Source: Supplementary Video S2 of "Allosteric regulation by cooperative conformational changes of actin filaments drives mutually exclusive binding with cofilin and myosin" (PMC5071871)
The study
The authors use purified proteins to ask how the myosin II motor and cofilin, two proteins that bind actin filaments, affect each other's binding. They use fluorescence microscopy, high-speed atomic force microscopy (AFM) and cosedimentation.

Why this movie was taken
It is the high-speed AFM test with the myosin motor fragment S1 present; a companion movie shows cofilin without S1. No cells are filmed. Skeletal muscle actin filaments are first imaged in buffer with 0.1 mM ATP (text card "Control"). Then 1 µM S1 is added, followed by 0.3 µM fluorescein-labelled chicken cofilin 2 at time zero. The image is a single panel of surface topography, not fluorescence; in the usual AFM colour scale, brighter orange means higher. Arrowheads were added by the authors: white for cofilin clusters, yellow for S1 molecules. Imaging was at 2 frames per second, played at 5. The clock is at top right, apparently min:s, and reads 05:16 in the last frame; the first frame is a text card without a clock. Scale is not known.

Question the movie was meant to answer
What binds to the filaments at each stage, where and for how long, and does filament appearance change after cofilin is added with S1 present?

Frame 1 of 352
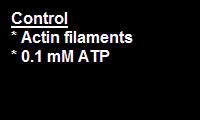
The system is a set of purified actin filaments, with no cell around them. Each filament is two strands of actin subunits wound into a helix, and in bare filaments known from other work the strands cross about every 36 nm, which AFM can record as regularly spaced high points. Two partners will be added. S1, the myosin II motor head, binds actin strongly when nucleotide-free or carrying ADP; ATP binding releases it, so with 0.1 mM ATP most attachments should be brief compared with the half second between images. Cofilin binds between neighbouring subunits along a strand, preferring ADP-actin. It binds cooperatively, so it grows into clusters that, in other studies, are thicker and more tightly twisted, with the half-helix shortened to roughly 27 nm; filaments often break near cluster edges.

The experiment asks whether S1, by touching and perhaps altering the filament, changes where cofilin clusters form and how long they last, and whether cofilin in turn affects S1 binding.

For now the card defines only the control state: actin with ATP, before S1 or cofilin is added. No filament is visible yet, so their integrity and helical pattern, the baseline for judging later binding, remain to be seen.

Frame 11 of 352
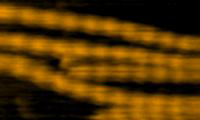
The actin filaments lie intact and undecorated in ATP, giving the baseline against which binding will be judged. About five run side by side, and each carries a regular row of high points, as expected where the two strands of the helix cross over. The spacing looks similar along and between filaments, with no stretch clearly taller or more tightly wound, so the helix appears uniform, as expected with no binding partner present. If these repeats are the usual 36 nm or so, the view spans only about ten half-helices.

One filament appears to end within the field, where its two neighbours diverge; whether this is its barbed or pointed end cannot be told. Where filaments lie closest, their crossovers look roughly in register, probably because they pack side by side on the supporting surface. That packing could hide some binding sites and restrain twisting, so later binding may be uneven for reasons other than S1.

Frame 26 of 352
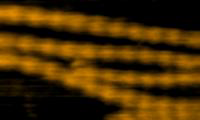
The actin filaments are still bare but not fixed in place: the one that ends within the field swings sideways, peeling away from one neighbour and settling against the other near its end. A gap opens beside its tip early in the interval and then lengthens along the filament, while a small lump at the tip stays close to the neighbour it left. Weak attachment to the surface would allow this, driven by thermal motion or perhaps a push from the scanning probe.

The end moves only about as far as the whole field drifts, so there is no clear gain or loss of subunits. The crossovers keep similar spacing and height after the filaments separate, so the helical pattern probably belongs to each filament rather than being imposed by packing. This weakens my earlier concern that packing permanently hides sites or restrains twist, at least here. Sideways shifts alone should therefore not be read later as S1 or cofilin binding.

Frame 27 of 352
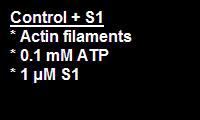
The system now gains its motor: 1 µM S1 joins the actin while ATP stays at 0.1 mM and cofilin is still absent. This is only the card announcing that condition, so no binding is visible yet and the bare filaments remain the baseline.

From solution studies of skeletal S1, ADP leaves quickly and ATP at this concentration should detach a strongly bound head within milliseconds. Far shorter than the half second between images, such contacts would probably appear as fleeting bumps or streaks on single filaments, if at all. A protrusion that stays at one site over several images would suggest something else, such as a head that cannot respond to ATP, or S1 stuck to the surface or trapped between filaments.

This step also isolates S1's own effect: any change in crossover spacing or height before cofilin arrives could be due to the motor, provided comparable filaments are imaged.

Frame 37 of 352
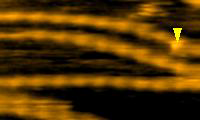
S1 now appears to touch actin singly and sparsely: the authors mark one compact lump on the side of a filament, while nearly all the remaining actin looks bare. That fits a motor cycling on 0.1 mM ATP, where few heads are strongly bound at any instant; without nucleotide, 1 µM S1 would be expected to coat the filaments far more densely. This one image cannot say how long the head stays. If the lump persists over several images, it would need the slower explanations raised earlier, or slow ATP binding, rather than ordinary release.

The crossovers remain regular on the clearest filaments, with no stretch obviously taller or more tightly wound, so S1 has no visible large-scale effect on the helix. Subtler changes in subunit shape would not show here. Faint streaks between filaments and the ragged lower patch could be mobile S1 or loosely held actin, and cannot be counted as binding.

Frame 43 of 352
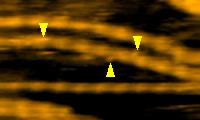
S1 is binding and releasing actin within about a second. The marked contacts change from image to image, appearing along three filaments, then none are marked in two successive images, then three return at new sites. The head marked earlier did not stay put: a bump close by is marked for two images, possibly the same head or another, and then is gone. One site on the straight lower filament is also marked twice running; everywhere else, marks last a single image.

This supports ATP-driven turnover rather than dead or trapped heads. The thin, bright streak on the upper filament fits a head caught for only a few scan lines. Two-image contacts outlast the expected milliseconds, so they could be rebinding nearby or slow release. Bumps between filaments, unmarked, could be S1 on the surface.

Contacts do not accumulate or cluster, and the crossovers stay regular, so these brief visits leave no visible lasting change in the helix before cofilin.

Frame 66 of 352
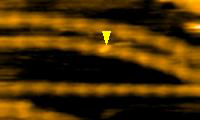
S1 keeps cycling on and off actin in ATP: over roughly 11 seconds the marked heads vary between none and four, averaging a little over one per image, and no rising load builds up. Most contacts now fall on the middle filament, and one is unusually long: a site on its outer edge, where it begins to bend, is marked in five successive images, joined in the last by a second head less than half a helical repeat away. Lasting two seconds or more, this far exceeds the milliseconds expected for ATP-driven release, so it is either rapid rebinding at one exposed place or a slow head. It then clears, so the head was not permanently trapped, and marks return to that stretch on either edge of the filament.

The latest head stands out as a taller, compact lump, perhaps caught in a different orientation or beside a second head. Elsewhere the crossovers remain regular, including on the lower filament, which bows and straightens without losing its pattern. The edge of the loose actin below recedes, probably by shifting on the surface; subunit loss cannot be excluded.

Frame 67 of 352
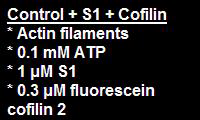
The last component, muscle-type cofilin, now joins actin, S1 and ATP. This card only announces it, so no cofilin binding is visible yet.

At about 19 kDa, cofilin is roughly a sixth the mass of S1 and would be hard to see as a single molecule here; its fluorescein tag gives no AFM signal. It should become detectable once neighbouring molecules form a taller stretch with closer crossovers, lasting over many images, whereas the longest S1 contact so far spanned five. Earlier high-speed AFM measured such stretches as about 2 nm taller, with half-helices about a quarter shorter (PMC4337605). At 0.3 µM, starting a cluster is probably the slow step, so a delay would not by itself mean that S1 blocks binding.

S1 and cofilin are thought to share part of their contact surface on actin, so direct competition is plausible. Yet with so few heads bound at once, a strong effect would more likely require S1 to leave a conformational change behind in the filament. Longer S1 contacts later could also reflect ATP being used up, not only cofilin.

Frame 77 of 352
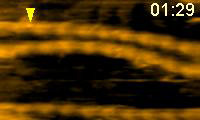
About a minute and a half after cofilin was added, S1 still makes isolated contacts with actin and the authors mark no cofilin. One head is marked, a slight bump on the outer edge of the upper filament. The three clear filaments are continuous. One place deserves watching: where the middle filament leaves the field, it stands somewhat taller than along the rest of its length, which it did not do with S1 alone. Loose material has also gathered on the surface there, and the field may have shifted during the card, so this could be cofilin, other protein, or a different part of the filament.

If it is not cofilin, the bare filaments fit slow cluster nucleation, or a state left by S1 that disfavours cofilin. Sparse S1 makes simple blocking of sites unlikely.

ATP shortage also seems unlikely so far: at the low basal rate known for S1, 1 µM should have used only around a tenth of the supply. The unmarked nub beneath the middle filament and the faint material between filaments could be S1, cofilin or surface protein, so neither counts as binding.

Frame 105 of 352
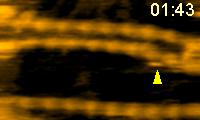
S1 is still cycling on and off actin, now for at least 1 min 43 s with cofilin present, and no cofilin cluster is marked. Marked heads vary between none and four and average about 1.4 per image, close to the load before cofilin, on all three clear filaments. Most visits last one image, but a few sites are marked for two or three in a row: on the upper filament at about 01:30, on the lower filament at 01:34–01:35, and on the middle filament's outer edge at 01:35. The latest, a thin, bright streak on that edge, has been marked for two images, as if a head were lingering or rebinding. With no build-up and no longer stays than before, ATP probably remains plentiful and cofilin is not visibly trapping S1 on actin.

The crossovers are sharp and evenly spaced along nearly all the visible actin, so a hidden cofilin-twisted stretch there is unlikely. The exception is the middle filament at the field's edge, which stays taller than the rest. Taller material also bridges the upper and middle filaments at the opposite side, where they converge, and persists over several seconds; it could be trapped protein or another piece of actin.

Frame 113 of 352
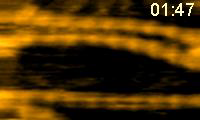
S1 keeps visiting actin briefly, now more sparsely, with never more than one head marked. Over about four seconds the head on the middle filament's bend is absent at 01:44, then one is marked at nearly the same place at 01:45, while single contacts appear on the upper filament and in the narrow gap between the two. The last images have none. The return to the bend suggests release and rebinding at a favourably presented site, though a head missed in one scan is possible.

No cofilin is marked, yet the middle filament at the field's edge is now distinctly taller than the rest of its length. The loose surface material and the lower filament there are raised as well, so cofilin is possible but not established.

The lower filament's lengthwise dark line at the end is probably a sideways shift during scanning, since its crossovers looked normal just before; I would not read it as strands separating. Elsewhere the crossovers keep even spacing. A faint strand reaching toward the lower filament at 01:45 breaks into streaks within a second, as mobile protein would. The tall junction of the upper and middle filaments persists, still unmarked.

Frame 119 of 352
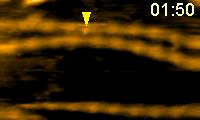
S1 continues to bind and release actin in ATP, with zero to three marked heads per image and still no marked cofilin cluster. Contacts now favour one stretch of the lower filament: a head on its outer edge at 01:48 is gone by the next image, then two are marked on opposite edges at 01:49 and two at neighbouring sites at 01:50. Half a second later none remain there, and a single head is marked on the upper filament. Repeated visits with empty images between them fit rebinding. Pairs could mean that one head makes nearby actin more receptive, but chance or better exposure could explain so few.

The lower filament's crossovers return within one image of the lengthwise dark line, supporting a brief scanning shift rather than strand separation. The last image moves all the filaments together, carrying the tall junction largely out of view, so it cannot be said to have come apart. In that image the lower filament tapers to what looks like a free end lying against the actin beneath it. The middle filament stays taller where it leaves the field; elsewhere the crossovers show no clear stretch of tighter twist.

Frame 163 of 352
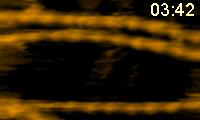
S1 now visits actin about half as often: marks fall from roughly 1.3 per image before the clock gap (01:50 to 03:20) to about 0.6 after it, and more than half the images have none. The busiest image, at 03:21, has four heads spread over the three filaments; most others last one image. If S1 were accumulating because ATP had run out, the load should rise, so release continues; the fall could mean lost active S1, less receptive actin, or simply fewer visible heads. Several marks return to particular places on the middle filament's outer edge, between crossovers, where a head can project sideways into view.

No cofilin is marked more than three and a half minutes after its addition. Away from the field's edge the crossovers keep their bare spacing, so no cluster has spread there. The middle filament's edge stretch is still taller than the rest, having outlasted the gap, which suits a stable structure better than passing protein. In the companion movie without S1, cofilin marks already stand on several filaments at about 03:23.

The lower filament's tapering end, resting on actin beneath it, is visible at 03:20 and again at 03:36.

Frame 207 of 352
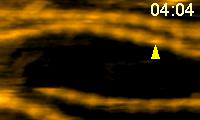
The lower actin filament now frees its end from the strand beneath it. It lay against that strand until about 03:54, lifts and bows away by 03:55, touches its neighbour again around 04:00, and at 04:04 stands clear as a tapering tip. A tapering end was already visible resting there at 03:20 and 03:36, so this is most likely an existing end coming unstuck, not cofilin severing; no cluster is marked there, and no taller or more tightly twisted stretch came first.

S1 contacts average about 0.6 per image but come in bursts: five are marked at once at 03:48, mainly on and around the upper filament, then almost none from 03:54 to 04:03, as random arrivals could give. Nearly all last one image, while a site on the middle filament close to its tall edge stretch is marked in two successive images at about 03:52. ATP still appears to be releasing heads.

The middle filament remains taller at the field's edge, unmarked. Crossovers elsewhere look regular where sharp, but the blur at 04:04 could hide small changes in twist.

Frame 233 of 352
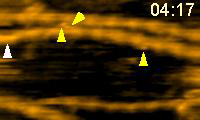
The authors now identify cofilin for the first time: from 04:15, about four and a quarter minutes after its addition, they mark a cluster on the middle filament at the field's edge. The actin there did not visibly change at that moment. It stands about as far above the rest of the filament as it did seconds earlier, and as it had since the first cofilin-stage images, with its nearest crossovers in the same places. The cluster may therefore have been present before it was marked, or a change may have occurred just outside the field. Its onset cannot be timed, and a late start should not be used as evidence that S1 delayed it.

The crossover interval next to the cluster is no shorter than on bare actin, so no tighter twist has spread inward.

S1 keeps visiting in bursts, with four heads along the middle filament's outer edge at 04:09. One site below the upper filament is marked at 04:06 and for two images at 04:08, probably rebinding or slower release. At 04:17 two heads meet in the gap between upper and middle filaments. The lower filament's free end settles back by about 04:09, favouring weak surface attachment over fresh severing.

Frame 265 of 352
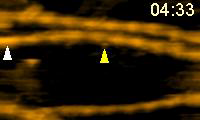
Cofilin's marked cluster on the middle filament holds through 04:33, unmarked in only one image, far longer than any S1 visit. Its tall stretch neither rises nor spreads into view. The neighbouring half-helix keeps at least normal length; in earlier AFM work clusters grew toward the pointed end and shortened only the first bare half-helix on that side (PMC4337605), so we may be looking at the barbed-end side, where no growth would be expected. That is a guess, since polarity is unknown.

S1 continues to turn over, with at most two heads per image. One stays on the middle filament's outer edge, far from the cluster, for four images at about 04:23–04:24, one of the longest visits seen. Another site, nearer mid-field, is marked at 04:27, 04:30, 04:32 and 04:33 but not in the images between, so it is repeated rebinding and not one long stay. Both places lie between crossovers, where the two strands lie side by side and a head can stick out sideways. Recurrence may therefore reflect the helix presenting the same favourable site, without any effect of cofilin. Heads are not accumulating elsewhere, which argues against ATP exhaustion.

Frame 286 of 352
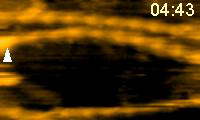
Cofilin's cluster persists on the middle filament at the field's edge, now marked for about 28 seconds, so its cofilins are either binding stably or being replaced as they leave. The cluster and its surroundings look brighter at 04:43, but the rest of the filament brightens in proportion, so this is a whole-image change and no cofilin has been gained. The tall stretch has not spread inward, and the actin beside it is unbroken.

S1 is sparse, with no head in most images and never more than two. The favoured site on the middle filament's outer edge is empty for several images and then occupied once more at 04:36, which again fits separate visits to one well-presented place. Single heads also appear in the gap between the middle and upper filaments at 04:35 and, within two crossovers of the cluster, at 04:38; two are marked on the middle filament at 04:41. S1 can therefore still bind near cofilin but does not accumulate there.

The lower filament's far part shifts and streaks without a convincing break, probably loose actin moving during scanning.

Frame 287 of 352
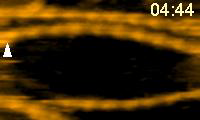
Cofilin's cluster is still marked on the middle filament at the field's edge, as tall relative to the rest of the filament as a moment ago. The whole image reads lower again, so the apparent rise at 04:43 was not cofilin binding and its loss is not cofilin leaving. The cluster has not visibly spread, and the neighbouring actin is unbroken.

The lower filament's far part, streaked a moment ago, is again a smooth, continuous strand with regular crossovers, which supports a brief movement during scanning rather than severing. All the filaments shift together, so this is drift and not bending, and it brings back into view the strand that diverges below the lower filament.

No S1 head is marked, consistent with continued release by ATP.

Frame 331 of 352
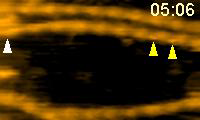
S1 remains active right beside cofilin: a head on the middle filament's outer edge, about one half-helix in from the cluster mark, is marked at 04:48 and then in four successive images at 04:49–04:51, at least a second and a half. The two proteins can thus occupy neighbouring actin on one filament. The same place was visited several times before the cluster was marked, so cofilin need not be attracting S1.

Elsewhere S1 keeps visiting in bursts, with four heads at 04:53, one on the upper filament's inner edge and three on the middle filament, and pairs on the lower filament at 04:56. Most images between have none, averaging 0.6 heads. At 05:06 two heads lie about one crossover apart on the middle filament, far from the cluster. Marks on that edge usually fall midway between crossovers, so such spacing may only reflect the helix and need no cooperation. ATP exhaustion still looks unlikely.

Cofilin's cluster, marked throughout, has not spread, and crossovers beyond it stay evenly spaced. By about 04:51 the lower filament has bowed outward and lies along the strand that diverged below it, probably a sideways shift on the surface. A tall patch at its far end at 05:02 is gone by 05:06, too brief for a cofilin cluster.

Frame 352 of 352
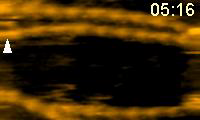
Cofilin's one marked cluster survives to the end, about a minute after it was first identified. The middle filament stays taller at the mark, as it was before marking began, but this does not advance inward. Because the field cuts the cluster off, growth on its hidden side and its shortened helix cannot be checked.

S1 turnover is at its sparsest, four marks in about ten seconds, all on the middle filament's outer edge. One head is marked at 05:08, another about one crossover nearer the cluster at 05:09 and again at 05:10, then one back near the first site at 05:14. The gaps and the return show separate binding events, not stepping by a single-headed fragment.

The three filaments end unbroken in view, with crossovers regular where sharp. In the companion without S1, eight cofilin marks already stand at about 03:23, and rows of up to seven consecutive crossovers are marked by about 04:06. Cofilin's poor spread here is consistent with S1 making actin resistant even after heads leave. Solution work found that one S1 per 25 actin subunits can change a filament's signal (PMC7246755), but S1 here is far sparser at any instant. One movie of each kind, with different numbers of filaments, cannot settle the cause.

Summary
Actin filaments are two-stranded helices that S1 and cofilin both bind. ATP makes S1 let go quickly, whereas cofilins help one another stay bound. For about 8 s in ATP alone, the filaments were bare, with regular crossovers, and one free end swung sideways. With S1 added, for about 15 s, zero to four heads were marked per image, averaging 1.4. After cofilin (clock time zero), S1 turnover continued at about 1.2 heads per image at 01:29–01:50, then at about 0.6 from 03:20 to 05:16; the clock skips the time between. About nine in ten S1 visits were marked in a single image, and the longest spanned four or five. One cofilin cluster was marked on the middle filament at the field's edge from 04:15 to the end. That stretch was already equally tall, relative to the rest of the filament, from 01:29, so its onset is uncertain; it never spread inward. S1 still bound beside it, once for four images (04:49–04:51). The lower filament's free end lifted, bowed and resettled from about 03:55, and no clear severing was seen. Probably ATP kept S1 sparse, while cofilin clusters were rare or resisted.

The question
Partly answered. S1 binds singly along all three clear filaments, usually for half a second or less, before cofilin (frames 37–66) and after it (77–352). Image rate limits these times, and I rely largely on the authors' marks. Cofilin shows one lasting, marked cluster (frames 229–352), cut off by the field's edge. Away from it the filaments look unchanged: crossover spacing stays within about 5% of the bare value, and the half-helix beside the cluster is not shortened. The companion without S1 shows what cofilin can do: eight marks by about 03:23, rows of up to seven marked crossovers by about 04:06, and crossovers about a fifth closer than on its own bare actin. The contrast supports S1 hindering cofilin clusters, but one movie of each, with different numbers and packing of filaments, cannot prove it or show how.

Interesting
First, S1 marks recur at positions about one half-helix apart on the middle filament's outer edge. After 03:20, 51 of 55 such marks between clear crossovers fall in the same middle two-fifths of the interval between them. The helix may present one sideways-facing set of sites per half-helix, with heads elsewhere hidden on top or below. This also explains neighbouring pairs (05:06) without cooperation. Moderate confidence in the pattern, low in the cause. Test: map contacts on filaments held in different rotations, or track fluorescent S1 at the same time.

Second, the S1 load roughly halved after the clock gap. Loss of active S1, changed actin, growing competition from unseen cofilin, or poorer visibility could each do this. Low confidence in any one. Test: image S1 and ATP for the same time without cofilin.

Third, the middle filament was tall at the field's edge from 01:29, long before the cofilin mark but not with S1 alone. Cofilin may have been there early, or the height may come from adjoining protein or a shifted field. Low to moderate confidence for earlier cofilin. Test: image a wider field, measure height and crossover spacing there, and detect the fluorescein label simultaneously.

